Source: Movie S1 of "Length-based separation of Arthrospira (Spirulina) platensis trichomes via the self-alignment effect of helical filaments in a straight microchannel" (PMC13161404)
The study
The authors pump a suspension of Arthrospira (Spirulina) platensis strain NIES-39, a cyanobacterium forming helical multicellular filaments (trichomes) about 10 µm in diameter and about 100 to 600 µm long, through a PDMS-on-glass microchannel, and examine how individual trichomes behave in the flow.

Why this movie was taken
It is an example of the high-speed videos analysed for the straight-channel region. It is a single grey-scale view on an inverted microscope, with no fluorescent marker. The two long horizontal lines are taken to be the channel walls; the wavy dark objects between them are trichomes. The main device's straight channel is 200 µm wide, 50 µm high and 42 mm long. The moulded '20' outside the channel may mark distance in mm, which would fit the paper's midstream window (17-23 mm from the entrance), but this is not stated. The paper's videos were captured at 2900 frames per s with 2 µs exposure; many frames in this file appear repeated. Flow rate for this clip, playback speed and scale bar are not given.

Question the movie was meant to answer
How do individual trichomes move, and what positions, orientations and shapes do they take, as they pass along the straight channel?

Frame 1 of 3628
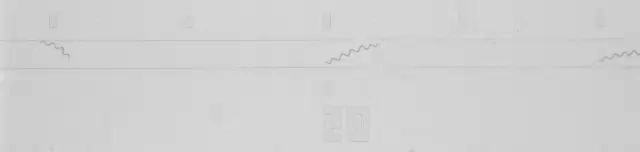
Each Arthrospira trichome is a single file of photosynthetic cells joined end to end and wound into an open helix. Their shared walls make it an elastic spring, and their pigmented, refractile contents probably make it show dark without a label. Helical trichomes can glide on surfaces, but in another strain only at about 0.02 µm per second on agar (PMC5945045), so pumped flow should dominate their transport here. In pressure-driven flow, fluid moves fastest mid-channel and slows to zero at the walls, so a trichome lying across the stream feels different speeds along its length. That shear should rotate it, and may bend or stretch it if the viscous load overcomes the helix's stiffness. The experiment asks which positions, orientations and shapes result.

Three well-separated trichomes are in view, one only partly. All keep regular coils and a nearly straight axis, with no obvious folding. None lies parallel to the walls: the central one slants across most of the channel, its upper end at or near one wall, while a shorter one tilts the opposite way. If the channel is the 200 µm device, these span very roughly 390 and 230 µm, longer than the channel is wide, so the walls could limit free tumbling in this plane. One frame cannot show flow direction, or whether these tilts are steady or passing phases of rotation.

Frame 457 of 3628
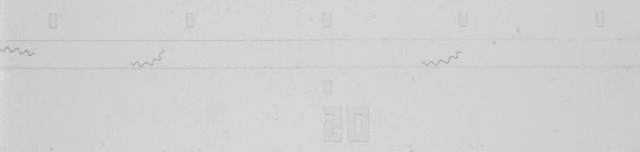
Flow carries the trichomes rightward, and single individuals can be followed as they reorient. The long central trichome, about 400 µm if the channel is 200 µm wide, began slanting from the lower wall toward the upper one. Its front then stood up against the upper wall, its middle sank to the lower wall to make a U by frame 22, and by frame 29 its rear lay at the upper wall in the opposite slant. The front end seems to stay ahead, so this is a swing between two tilts rather than an end-over-end tumble. Slow fluid at the far wall probably brakes the front while faster fluid pushes the middle past it. The coils stay distinct, so the trichome bends as a soft spring and recovers from the fold.

Trichomes of roughly 250 to 340 µm instead kept one tilt across most of the field, rear end beside a wall and front toward midstream, as the two complete ones do now. A short fragment in midstream moved about 1.6 times faster, as expected where the fluid is fastest. Later a hairpin passed with its bend leading; a curled trichome caught up from behind, and the two travelled on as one clump.

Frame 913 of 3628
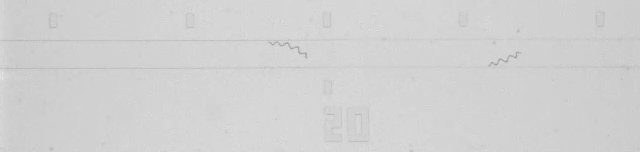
Short trichomes hold a tilt set by the half of the channel they occupy. The two now present mirror each other, one end at or near its own wall and the other slanting rightward toward midstream, and each has kept about 20 degrees to the walls since it entered. Because the flow runs rightward, this is the stretching direction of the shear, which should help keep them straight. The upper one lies flatter beside its wall and steepens inward, probably because shear is strongest there.

Longer trichomes, roughly 370 to 460 µm if the channel is 200 µm wide, do not hold it. Their arches and U shapes are stages of a swing: an arch bent at the upper wall turns an upper-half slant into a lower-half one (frames 477 to 526), and a U bent at the lower wall does the reverse (frames 701 to 743). One did both in turn, a U near 736, an arch near 771 and a second U by 806, so the folding is repeated and reversible. The opposite shear in the two halves probably drives it, because these filaments reach into both.

Others travelled as crossing groups, one of at least three holding together from frame 477 until it left. The channel was then empty to about frame 603, so trichomes arrive unevenly.

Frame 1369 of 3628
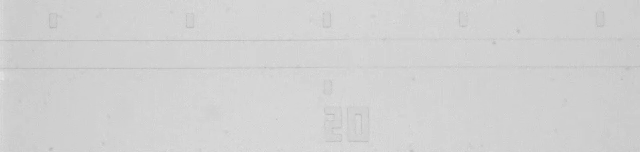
The wall contacts are brief: the channel has been empty since about frame 1226, so none of the trichomes that lay against a wall stayed attached. Gliding needs surface contact and is far slower than this transport, so it adds little here. The gap itself likely reflects uneven supply.

Before the gap, long trichomes kept swinging between the two tilts. One of about 350 µm, if the channel is 200 µm wide, entered hooked up from the lower wall, became a U by frame 1009 and lay straight in the opposite slant by 1037. A longer one, about 430 µm, went the other way: an upper-half slant at 1030 arched against the upper wall by 1058, then stretched straight across the channel at 1072 and curled toward a U by 1093. Each wall thus seems to catch the leading end and start the next fold. A third trichome entered folded across the channel at 1086 and opened into a lower-half slant by 1121, so a hairpin can also undo itself. Isolated shorter trichomes again kept one tilt.

Several trichomes bunched at the left edge at frame 1142 can be followed to the right edge by 1219. One drew clear ahead while the rest stayed overlapped, so some neighbours separate and others do not; true entanglement is unproven.

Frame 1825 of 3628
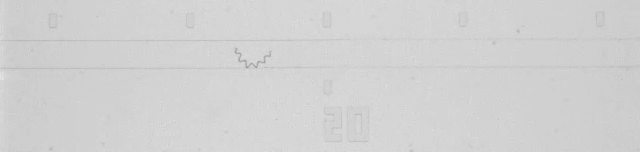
Trichome length largely decides whether the flow merely aligns the helix or folds it. Three short trichomes, roughly 230 to 260 µm if the channel is 200 µm wide, held the mirrored tilts, two near the lower wall and one near the upper. A trichome of about 450 µm instead went from an upper-half slant at frame 1506, through an arch at 1527, to a lower-half slant at 1548, within about 2.4 mm of travel. In other flexible fibres, viscous load overtakes bending stiffness steeply as length grows, and a long filament here also reaches into both halves of the channel.

The current U, roughly 380 µm along its axis, is partway through the opposite swing. It entered as a lower-half slant near frame 1800; since then its rear arm has lifted from the lower wall, leaving the bend there. The rear arm lies in the compressive direction and the front arm in the stretching one, so the fold is probably buckling under load. Its coils remain distinct.

A crowded group crossed the field together, and a looped pair passed almost unchanged. Another crossing pair separated by frame 1702 into an arched trichome that ran ahead and a hairpin. The hairpin moved at only about 0.7 of the short trichomes' speed and was caught from behind by 1737, so contact can be temporary and folded shapes can start collisions.

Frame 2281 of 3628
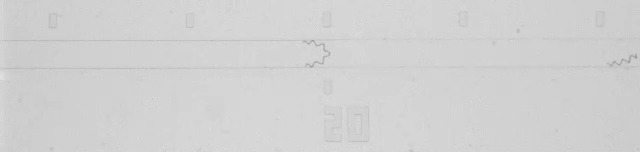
A hairpin across the whole channel is a lasting shape, unlike the U. The current one, roughly 400 µm along its axis if the channel is 200 µm wide, has kept its bend leading in midstream and its ends beside opposite walls since it entered near frame 2234. It advances steadily at about three quarters of the speed of the short tilted trichomes, so its ends are probably held back by slow near-wall fluid or contact while faster midstream fluid pushes the middle. The resulting tension in both arms would keep it from swinging.

The earlier U did swing: its rear arm rose to the upper wall and by frame 1842 it lay in the upper-half slant, front end still ahead. A second long trichome went from an arch at 1933 through a lower-half slant to a U by 1975. Lateral position matters too: a trichome of about 385 µm centred near midstream stayed almost straight and moved about 1.4 times as fast as the short ones beside the walls.

Shorter trichomes again held the mirrored tilts, flatter near the wall and steeper inward. One of about 290 µm near midstream turned gently from one tilt to the other without folding, and drew alongside a slower neighbour at the upper wall. Two or more crossing filaments stayed together across the field (frames 2010 to 2094).

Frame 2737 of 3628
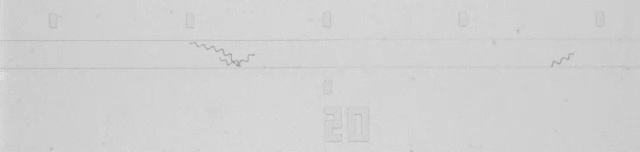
Neighbouring trichomes can move as one mechanical unit when crowded. If this is the 200 µm device, each coil is roughly 36 to 43 µm across in a 50 µm depth, leaving little room for one helix to pass over another, so crossing filaments probably touch. Two trichomes that entered overlapping near frame 2528 lay side by side, bent into a U together by 2556 and reached the upper-half slant together by 2570, coils nearly in step. A third that entered with them drew ahead, so the association is not always lasting. The current crossing formed in view: the front of a long trichome slanting down from the upper wall overlapped the rear of a shorter one at the lower wall by 2724. Whether they are entangled is unclear.

A long trichome, about 370 µm, shows that a swing can fail. Its arch opened into a lower-half slant, its front then hooked on the upper wall and it made a U at frame 2507, but it fell back to the same slant. A tightly coiled one, about 250 µm long with coils 40 to 55 µm apart instead of the usual 65 to 70, turned from one tilt to the other without folding. The hairpin left with its shape unchanged. Other short trichomes mostly kept their tilts, although one about 325 µm long lay almost parallel to the flow in the upper half before arching.

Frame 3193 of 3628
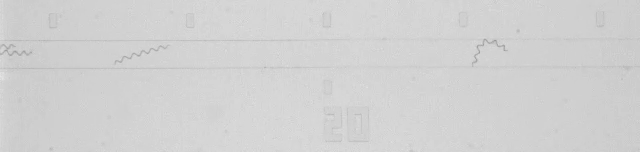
The straight and the arched long trichomes now in view are probably at different stages of the same swing, so they need not differ in stiffness. Both are very roughly 400 to 430 µm if the channel is 200 µm wide. The arched one entered in the upper-half slant near frame 3144, flattened and bowed from 3165, and now has its bend at the upper wall and its rear end at the lower. Its front arm lies along the upper half's stretching direction, while the steep rear arm has been turned through the compressive one. The other entered near 3179 and has so far kept the lower-half slant, its front nearing midstream and beyond.

A midstream hairpin crossed the whole field between frames 3067 and 3172 almost unchanged, at about three quarters of the speed of a short upper-wall trichome, which nearly caught it. Near-wall drag on both ends thus seems to hold the fold stable.

Crossing trichomes also swing together: the pair present at 2738 arched at the upper wall by 2759 and left in the lower-half slant. Another two entered close together, overlapped by 2948 and became a crossed V, whereas the next pair was already overlapping at the left edge. Some contacts therefore arise in the channel and others before it. Between groups the channel was empty (2836 to 2906 and 3004 to 3025), and another group is now entering.

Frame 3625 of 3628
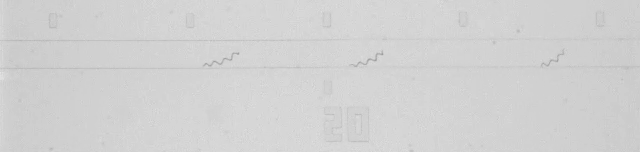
Shear near the side walls seems to be the main control on short, isolated trichomes. The three now present, very roughly 210 to 270 µm each if the channel is 200 µm wide, entered one after another with the rear end near the lower wall, slanting rightward into midstream, and have held that tilt ever since. In a channel that shallow, fluid should slow sharply only within about a depth of each side wall, so the wall probably retards the rear end while the front is carried along. Slender rigid fibres in simple shear usually lie closer to the flow direction, so this steeper tilt probably also reflects confinement or wall contact.

Straight and folded forms proved to be stages in long individuals. The straight trichome of frame 3193 hooked on the upper wall, became a U by 3207 and lay in the upper-half slant by 3242, while the arched one had opened into a lower-half slant by 3207. Another, about 435 µm, arched at 3319 and was almost straight across the channel at 3340. A fourth bent at the lower wall, its front arm nearly upright at 3410, and opened the opposite way by 3452.

The group entering at 3193 slid apart by 3249, so overlap there was not entanglement; a crossing pair at 3305 stayed together to its exit. A gap followed from 3473 to 3550. Absolute speed remains unknown.

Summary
Each Arthrospira trichome behaves as a soft helical spring carried rightward by the pumped fluid; gliding adds little. Its coils stay distinct while its axis tilts or bends. Short trichomes, roughly 200 to 330 µm if the channel is 200 µm wide, mostly hold one tilt across the field: rear end beside a wall, front toward midstream, mirrored in the two halves (frames 913, 3625). This is the stretching direction of the shear. Longer ones, about 350 to 460 µm, mostly swing between the two tilts by folding. The front reaches the far wall and hooks, the filament becomes a U at the lower wall or an arch at the upper, and it reopens in the opposite slant, its front apparently still ahead. The U at 1825 and the arch at 3193 are such stages. A few fold into hairpins with an end beside each wall; two of these, one present at 2281, crossed the field unchanged and more slowly than the short trichomes. Crossing groups sometimes travel and swing together (2737) and sometimes separate. An empty channel at 1369 argues against lasting wall attachment.

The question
The movie answers this largely. Individuals can be followed across the field, so motion, position, orientation and shape are all visible: steady tilt in short trichomes, repeated swinging with reversible folds in long ones, stable hairpins, and faster travel near midstream. Some cases break the length rule: a trichome of about 385 µm near midstream stayed almost straight (from 1842), and a tightly coiled one of about 250 µm turned without folding (2318 to 2381). One swing failed (2507). Absolute speed, depth and behaviour beyond this field are not shown, and wall braking and buckling are inferred from shape. A known flow rate, true frame timing and depth imaging would be needed.

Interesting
First, hairpins persist while U shapes reopen. Tension from wall-held ends may trap a filament folded symmetrically about midstream, but one folded trichome opened (1086 to 1121). Confidence is high for the contrast, moderate for the cause. Follow hairpins along the whole channel, and vary channel width.

Second, some of the shortest wall-side trichomes wobble by several degrees between sampled frames (2661 to 2745, 3375 to 3459). The helix may be rolling about its axis, which near-wall shear could drive. Confidence is moderate for the wobble and low for rolling. Image at higher magnification with true frame timing, and compare straight mutants.

Third, some crossing trichomes stay together to the edge of the field (3305 to 3389), while others slide apart (3193 to 3249). Interlocked coils or sticky polysaccharide could hold some together, which could affect settling or grazing. Confidence is low to moderate. Resolve contacts in depth, stain the polysaccharide, and compare gently dispersed cultures.

